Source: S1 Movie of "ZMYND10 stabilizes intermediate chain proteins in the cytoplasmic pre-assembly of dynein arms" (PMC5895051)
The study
Mutations in human ZMYND10, which encodes a cytoplasmic protein of ciliated cells, cause primary ciliary dyskinesia, a disease of motile cilia. The authors made mice with the Zmynd10 gene deleted and examined their tissues, their motile cilia and the proteins of the dynein arms, the motors of the cilium.

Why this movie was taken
It is the wild-type control, from a postnatal day 16 mouse; a companion movie shows a Zmynd10 −/− mouse of the same age. The brain was removed into ice-cold medium and cut into 150 µm sagittal sections, and the ependymal cilia of the third ventricle were filmed. Single panel, grey-scale phase contrast, 63× objective, high-speed camera; no fluorescent marker, so brightness reports no particular molecule. Acquired at 100 frames per second; whether the file keeps every acquired frame, and its playback speed relative to real time, are not stated. No clock or scale bar is printed. The paper does not label structures in the frames.

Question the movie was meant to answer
What do the cilia lining the brain ventricle do over time in a wild-type mouse?

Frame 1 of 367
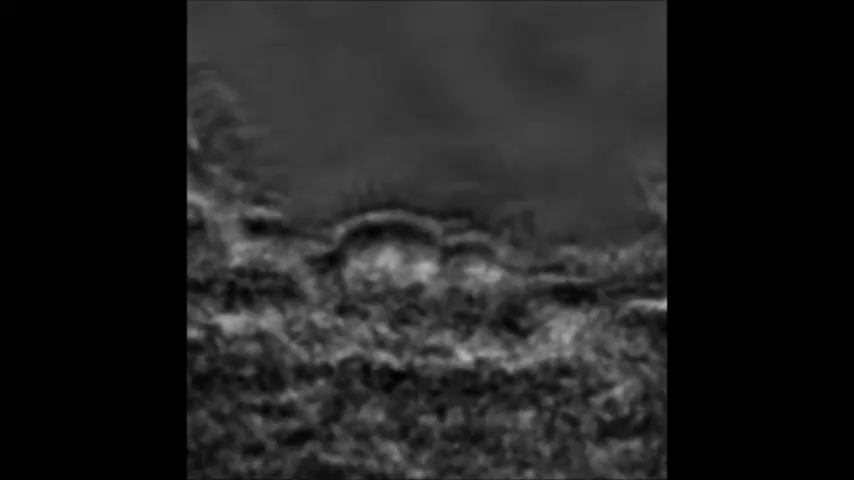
This slice cuts across the wall of the third ventricle, where a single layer of ependymal cells separates brain tissue from cerebrospinal fluid. The smooth, featureless space is the lumen. The grainy mass beneath is the ependyma and underlying brain, with contrast coming only from differences in refractive index. From other work, mature ependymal cells carry tufts of motile 9+2 cilia, and most of this wall should be multiciliated by about postnatal day 16. Outer and inner dynein arms use ATP to slide neighbouring microtubule doublets, and the axoneme's linkages turn that sliding into bending; coordinated strokes across the tufts move the fluid along the wall. The arms are preassembled in the cytoplasm before entering the cilium, the step ZMYND10 is thought to assist. This wild-type slice therefore sets the reference for beating when the motors are intact.

At this instant the epithelium keeps a continuous border with the lumen. One cell surface bulges as a smooth dome, probably a ciliated apex, though swelling from slicing could also round it. Faint hair-like streaks project from the dome, and a denser fringe, probably cilia, extends into the fluid from the wall at one side. One frame cannot show whether they beat; blurred outlines are compatible with movement but also with defocus.

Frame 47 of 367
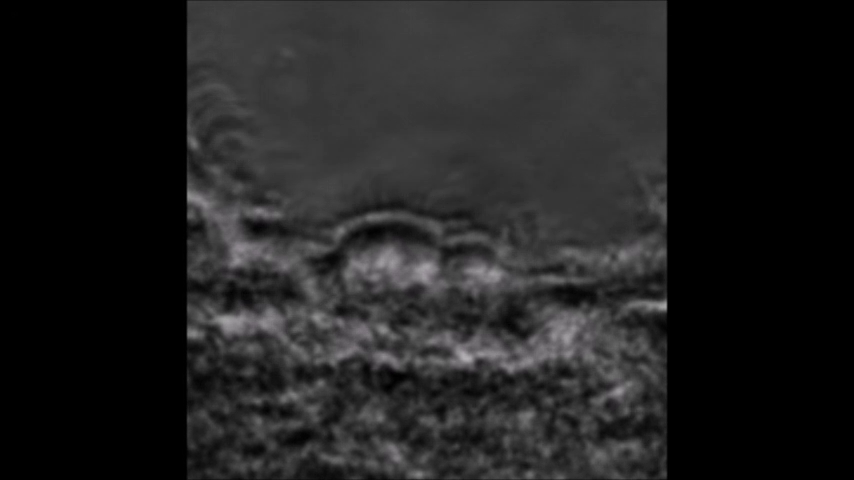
The cilia are beating fast on an epithelium that itself stays still. The fringe along the side wall returns to the same profile about every three frames, while the domes and the brain tissue beneath hold position, so slice drift cannot explain it. The tuft beside the smaller dome also cycles, in a little over two frames. On the large dome, individual shafts change angle and visibility from frame to frame without one clear rhythm. Such rapid recurrence fits dynein-driven bending of cilia anchored by basal bodies in the apical cortex, and supports the dome being a ciliated apex, though it may still be swollen. If every acquired frame was kept, the fringe beats about 34 times per second, near the 28 to 36 Hz reported for rat ependyma at 30 to 37 °C (PMC3555703), although three frames per beat is sparse sampling and stroke direction is not resolved.

Fluid is also moving toward the wall. A blurred object enters from the open lumen, followed by a small particle that covers about two fifths of the large dome's width in 20 frames on a steady course, so directed flow is already likely.

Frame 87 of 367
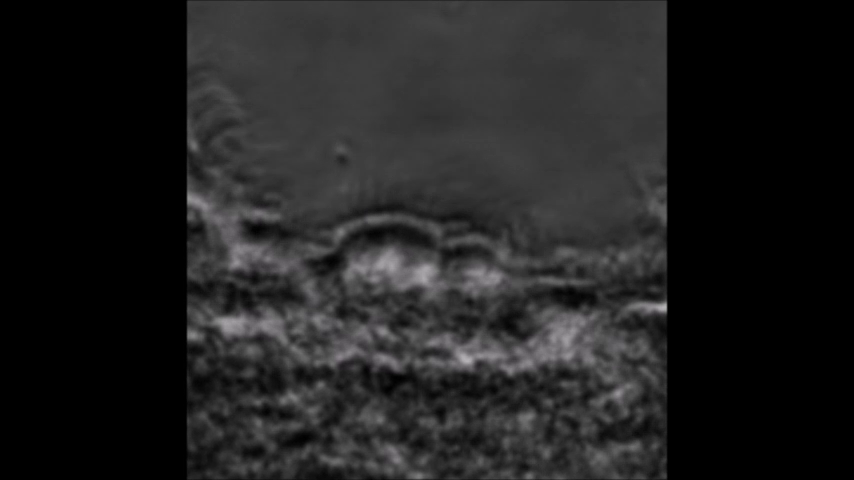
The fluid over the ependyma is moving in a directed way, probably driven by the beating cilia. The particle that was already heading for the wall holds its pace from the open lumen, then veers away from the side-wall fringe and approaches the large dome. Brownian jitter would not hold such a course. Because fluid cannot readily cross the epithelium, an inflow must turn along it, so the curved path fits ciliary strokes pushing fluid along the surface and drawing replacement fluid from the lumen. Drift of the bath could contribute, and one tracer cannot map the flow. The particle also sharpens, so it is probably moving through the focal plane as well.

The side-wall fringe keeps its beat of about three frames. Streaks over the dome keep switching between upright and slanted, and the tuft beside the smaller dome repeatedly becomes clear and then faint, while the cell bodies stay put. This continued cycling supports active beating, although it does not show which half of the cycle is the power stroke.

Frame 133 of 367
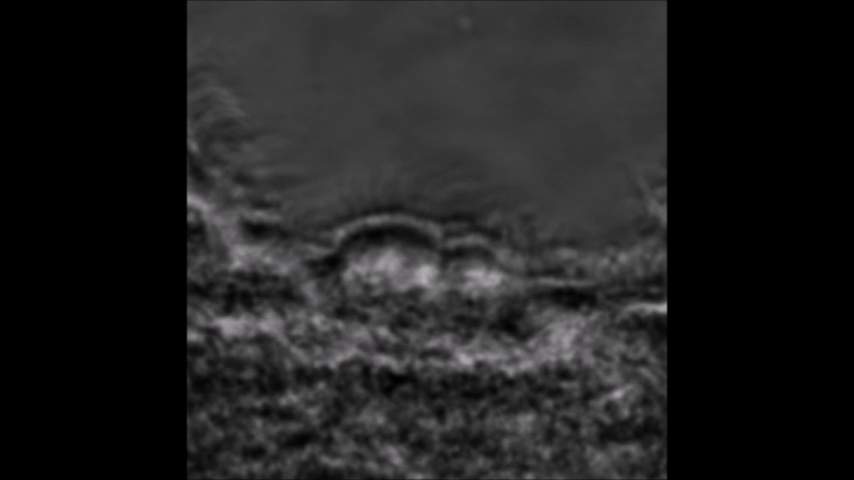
The ciliary layer is now carrying fluid along the ependymal surface. The particle crosses above the large dome's cilia, away from the side-wall fringe, then dips over the shoulder and runs across the smaller dome toward the tuft on its far side, close against the cells. Its pace nearly doubles past the dome's crest, whereas a second particle far out in the lumen creeps slowly toward the wall, covering several times less distance in the same number of frames. Fluid moving faster near the tissue than far from it is hard to explain by bath drift, which friction should slow at the wall, so this strengthens the case for ciliary propulsion. The effective stroke over the dome therefore probably points toward the smaller dome, though two tracers at uncertain depths are thin evidence.

The cilia at the dome's crest keep flicking between upright and leaning toward the smaller dome, while those on the shoulder lie low in that direction in most frames. The whole tuft is thus biased along the flow, as expected if its basal bodies share an orientation, though the dome's curvature also tilts the shoulder cilia.

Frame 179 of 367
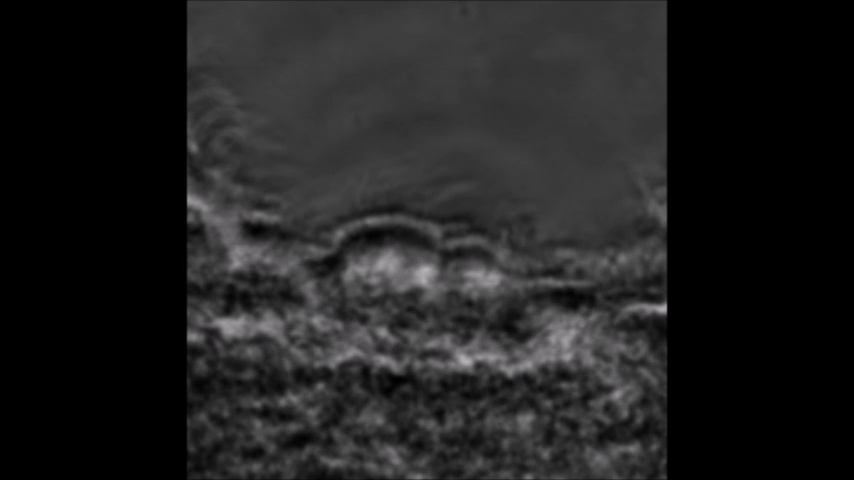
The surface current delivers the first particle to the tuft beside the smaller dome, where it halts among the cilia as a dark and bright spot and then fades, probably leaving the focal plane. The inflow behind it continues: the distant particle quickens toward the wall and dims well short of the cilia, and another faint particle enters from the same part of the lumen. A small dark speck also appears above the fluid over the large dome and moves across toward the smaller dome's side. Three tracers on converging courses fit fluid drawn to the ciliated surface better than uniform bath drift does, although changes in depth could alter their apparent speeds.

Over the large dome two groups of cilia behave differently. Crest cilia flick between upright and slanted within one or two frames, while shoulder cilia form long streaks lying low toward the smaller dome in nearly every frame. The low streaks are therefore mostly the shoulder's usual posture and not a late stage of the crest's stroke. The side-wall fringe still repeats about every three frames, so views spaced many frames apart sample different beats.

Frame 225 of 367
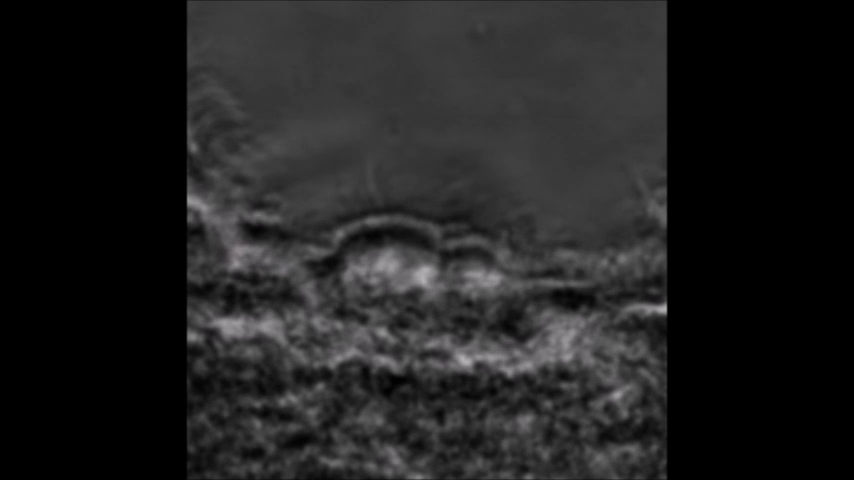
The cilia keep beating and the fluid above them keeps flowing, with its direction now clearer. The small dark speck above the large dome moves away from the side-wall fringe and across toward the smaller dome's side, mostly parallel to the tissue. The distant particle that had dimmed is still faintly visible on a separate path, travelling toward the wall and past the smaller dome. The newest particle, farther out in the lumen, takes a shorter path aimed more toward the wall. All three move more slowly than the first particle did as it crossed the dome's cilia, so flow probably weakens with distance from the epithelium and turns along it, as expected if cilia drive it. Unknown depths still limit the comparison.

Cilia at the crest continue to switch between upright and leaning toward the smaller dome, ending as one long, nearly upright streak, while those on the shoulder stay low. Upright shafts at the crest beside low ones on the shoulder argue against a steady flow simply holding all the cilia over. The domes keep their shape, so the bending is in the cilia themselves.

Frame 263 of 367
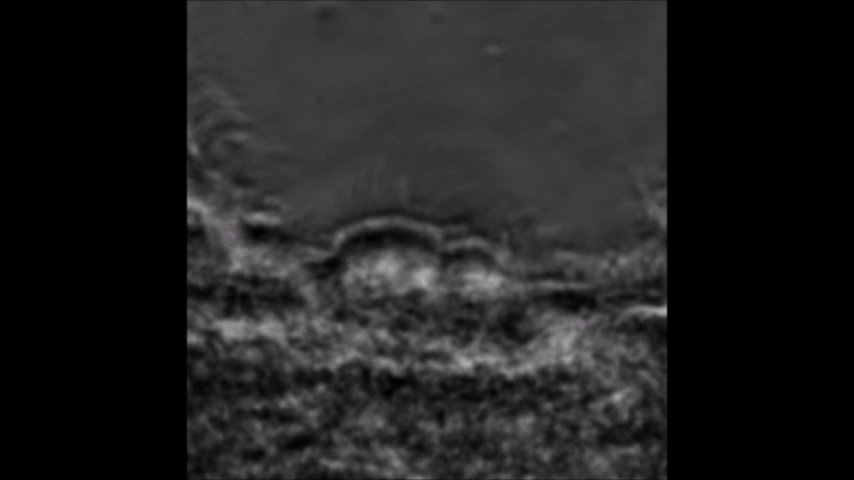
The cilia on the large dome probably bend as a loosely coordinated group, and the flow they appear to sustain continues. Crest cilia appear as a single long streak, as short stubs, as slanted and curved shafts, and finally as several side-by-side upright streaks, while the shoulder cilia stay low toward the smaller dome. Similar postures in adjacent shafts suggest that neighbouring axonemes bend in nearby phases, as hydrodynamic coupling and aligned basal bodies allow in other multiciliated epithelia. Because the side-wall fringe repeats about every three frames, these postures come from many different beats rather than one slow stroke.

Two tracers now run along the tissue instead of into it. The dark speck passes from above the crest toward the shoulder, and the older faint particle moves on beyond the smaller dome. Far out in the lumen, the newer particle creeps toward the wall and slightly toward the smaller dome's side. Two more blurred particles enter late and also start toward the tissue, strengthening the case for persistent inflow, although bath drift could still contribute at that distance. The epithelium beneath keeps its shape.

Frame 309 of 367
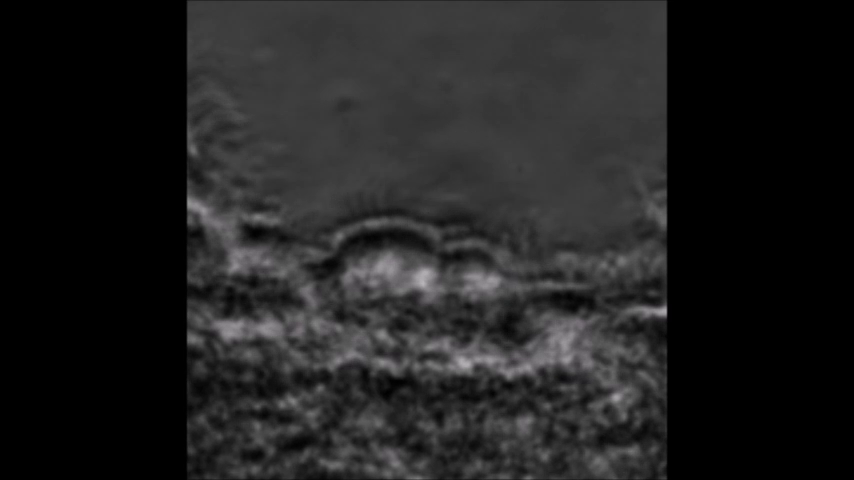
The inflow towards the ependyma continues, but unevenly across the lumen. The two blurred particles that had just entered head steadily for the wall, drifting slightly toward the smaller dome's side, and a third enters beside the side-wall fringe and does the same. Of the first two, the one nearer the fringe covers the most ground, while the earlier bright particle creeps less than half as far before fading. All these are far from the tissue, so distance from the epithelium alone does not set the speed: position along the wall, and perhaps depth, matters too. Closer in, fluid beyond the smaller dome keeps moving along and toward the wall, carrying the older particle about half the large dome's width, while the dark speck clears the large dome's shoulder and also passes beyond the smaller dome. Probably the side wall and dome together draw the strongest supply between them. A single uniform drift would not give such different speeds, though a sheared bath flow could.

Cilia on the crest appear as tall fans in some frames and short stubs in others only a frame or two apart, too fast for any change in length; probably only their anchored lower shafts stay in view while the tips sweep fast or leave focus. The shoulder cilia stay low, and the ciliated surface keeps its shape.

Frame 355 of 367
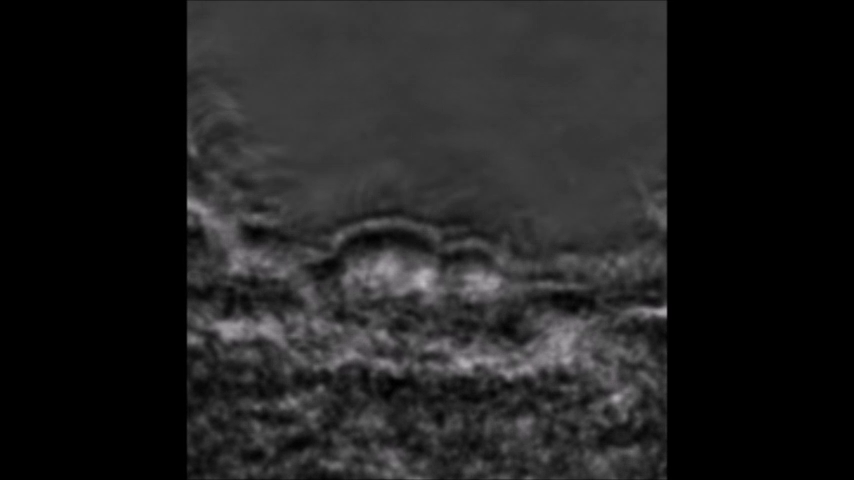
The beating cilia probably still draw fluid in, and one particle now enters the ciliary layer of the large dome itself. The darker of the late arrivals descends from the lumen at a nearly even pace, about two large-dome widths per 100 frames, drifting slightly toward the smaller dome's side, until it is hard to separate from the crest cilia. The first particle turned well above the crest and ran along it; this one keeps descending, so it probably rides a different depth or streamline of the same inflow. Two other tracers agree on direction: the particle that entered after it descends toward the fluid over the dome's shoulder at a similar pace, and faint ones beyond the smaller dome move on away from the side wall. The flow pattern therefore persists, although sheared bath flow or changes in depth remain possible.

On the large dome, crest cilia appear as short combs, slanted fans, separate upright shafts and long, curved profiles arching side by side, mixed from frame to frame. The shared curvature suggests that neighbouring axonemes bend in nearby phases. The side-wall fringe keeps its three-frame beat, and the cell bodies keep their shape.

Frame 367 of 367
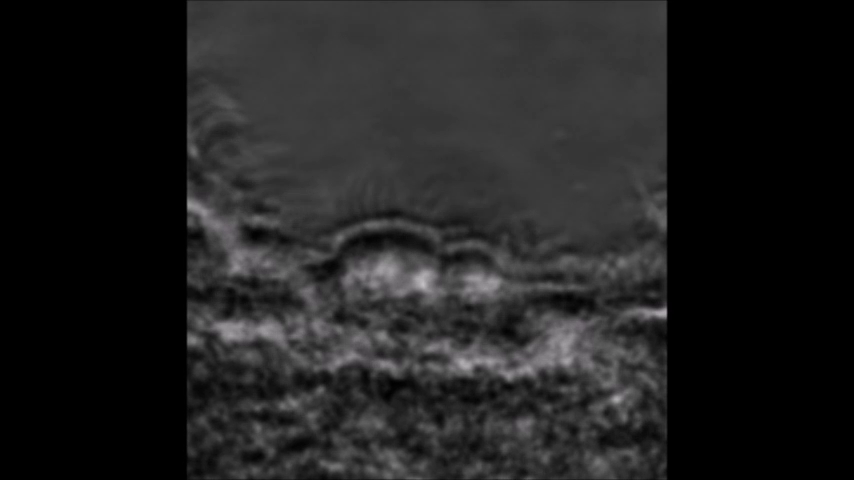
The cilia are still beating at the end, faster than the dome's changing postures suggest at first sight. The side-wall fringe keeps recurring about every three frames, which would be roughly 34 beats per second if every acquired frame was kept. On the large dome, arched, short, upright and slanted crest shafts replace one another within one or two frames, and no posture returns at a fixed spacing long enough to time, so the dome's own rate is not resolved; shoulder cilia remain low toward the smaller dome. Regular recurrence in the fringe on a wall that keeps its shape is better evidence for active, dynein-driven bending than any single sequence on the dome, because passive sway would not hold so steady a rhythm.

The flow also goes on. One particle keeps descending toward the fluid above the dome's shoulder, while two faint ones beyond the smaller dome creep toward the wall and away from the dome at less than half its pace. Those two are probably tracers that arrived earlier, and at that speed bath drift could account for them. Overall, these wild-type cilia keep beating throughout the movie and probably maintain local flow along the ependyma, the baseline for comparison with the mutant.

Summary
Ependymal cells form the wall between brain tissue and ventricular fluid. From other work, their motile cilia bend when ATP-driven dynein arms slide microtubule doublets, moving fluid along the wall. Times assume every frame acquired at 100 per second was kept (about 3.7 s in total); at least one frame is repeated (361–362). From start to end, the fringe on the side wall repeated its profile about every three frames and the tuft beside the smaller dome in a little over two. Crest cilia on the large dome switched between upright and leaning toward the smaller dome within a frame or two, while shoulder cilia lay low in that direction. The cells kept their shape; the whole slice shifted slightly away from the lumen, by about 7% of the large dome's width, too slowly to explain the bending. Between about 0.3 and 1.5 s, a particle travelled in from the lumen, nearly doubled its pace over the dome and halted at the tuft beyond the smaller dome. Later tracers also moved toward the tissue and toward the smaller dome's side, at different speeds. Cilia therefore probably sustain a local surface current fed from the lumen.

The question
Wild-type cilia keep beating throughout the movie and probably move fluid along the wall. The movie answers clearly that they are motile: the fringe's rhythm is present in every interval from frame 1 to 367. The companion Zmynd10 −/− movie shows upright cilia that do not beat visibly and no comparable rhythm. How fast they beat is answered only conditionally. About 34 beats per second in the fringe and 44 in the tuft follow if no frames were dropped and the true rate is below 50, in line with 36 Hz for rat ependyma at 37 °C (PMC3555703). That work was filmed at 400 frames per second, and another study advises at least 150 (PMC9178357), so aliasing cannot be excluded. The dome's own rate is not resolved. Directed transport is supported best by the particle in frames 28–145. Bath flow is not excluded for the slow tracers, since a blurred object in the mutant also drifts slowly. Stroke direction remains uncertain. The mutant comparison links motility to Zmynd10, but neither movie shows dynein arms.

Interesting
1. Particles move from the lumen toward the tissue and several then run along it, past the smaller dome, with the fastest pace just above the cilia. Ciliary tufts may set up a local current that exchanges near-wall and bulk fluid, as in the cilia-driven streams of third-ventricle explants (PMC7017332). Moderate confidence; few tracers, unknown depths. Test: track many beads in three dimensions, before and after reversibly stopping the cilia.

2. Neighbouring cilia on the dome often share curvature, yet the two halves of its crest change angle with only weak correlation (about 0.3), and side-wall fringe and tuft beat at different rates. Coordination may be local, set by hydrodynamic coupling or aligned basal bodies. Low to moderate confidence, as cilia overlap in profile and are sampled sparsely. Test: film faster, measure phase along the cell by kymograph, change medium viscosity, and stain basal feet for orientation.

3. The large cell bulges into the lumen yet appears to keep beating cilia. It may be swollen by slicing, with its ciliary anchoring and ATP supply intact, or normally domed. Low confidence about the cause. Test: compare fixed, unsliced ventricle wall, vary osmolarity, and add a dye that enters damaged cells while recording beating.

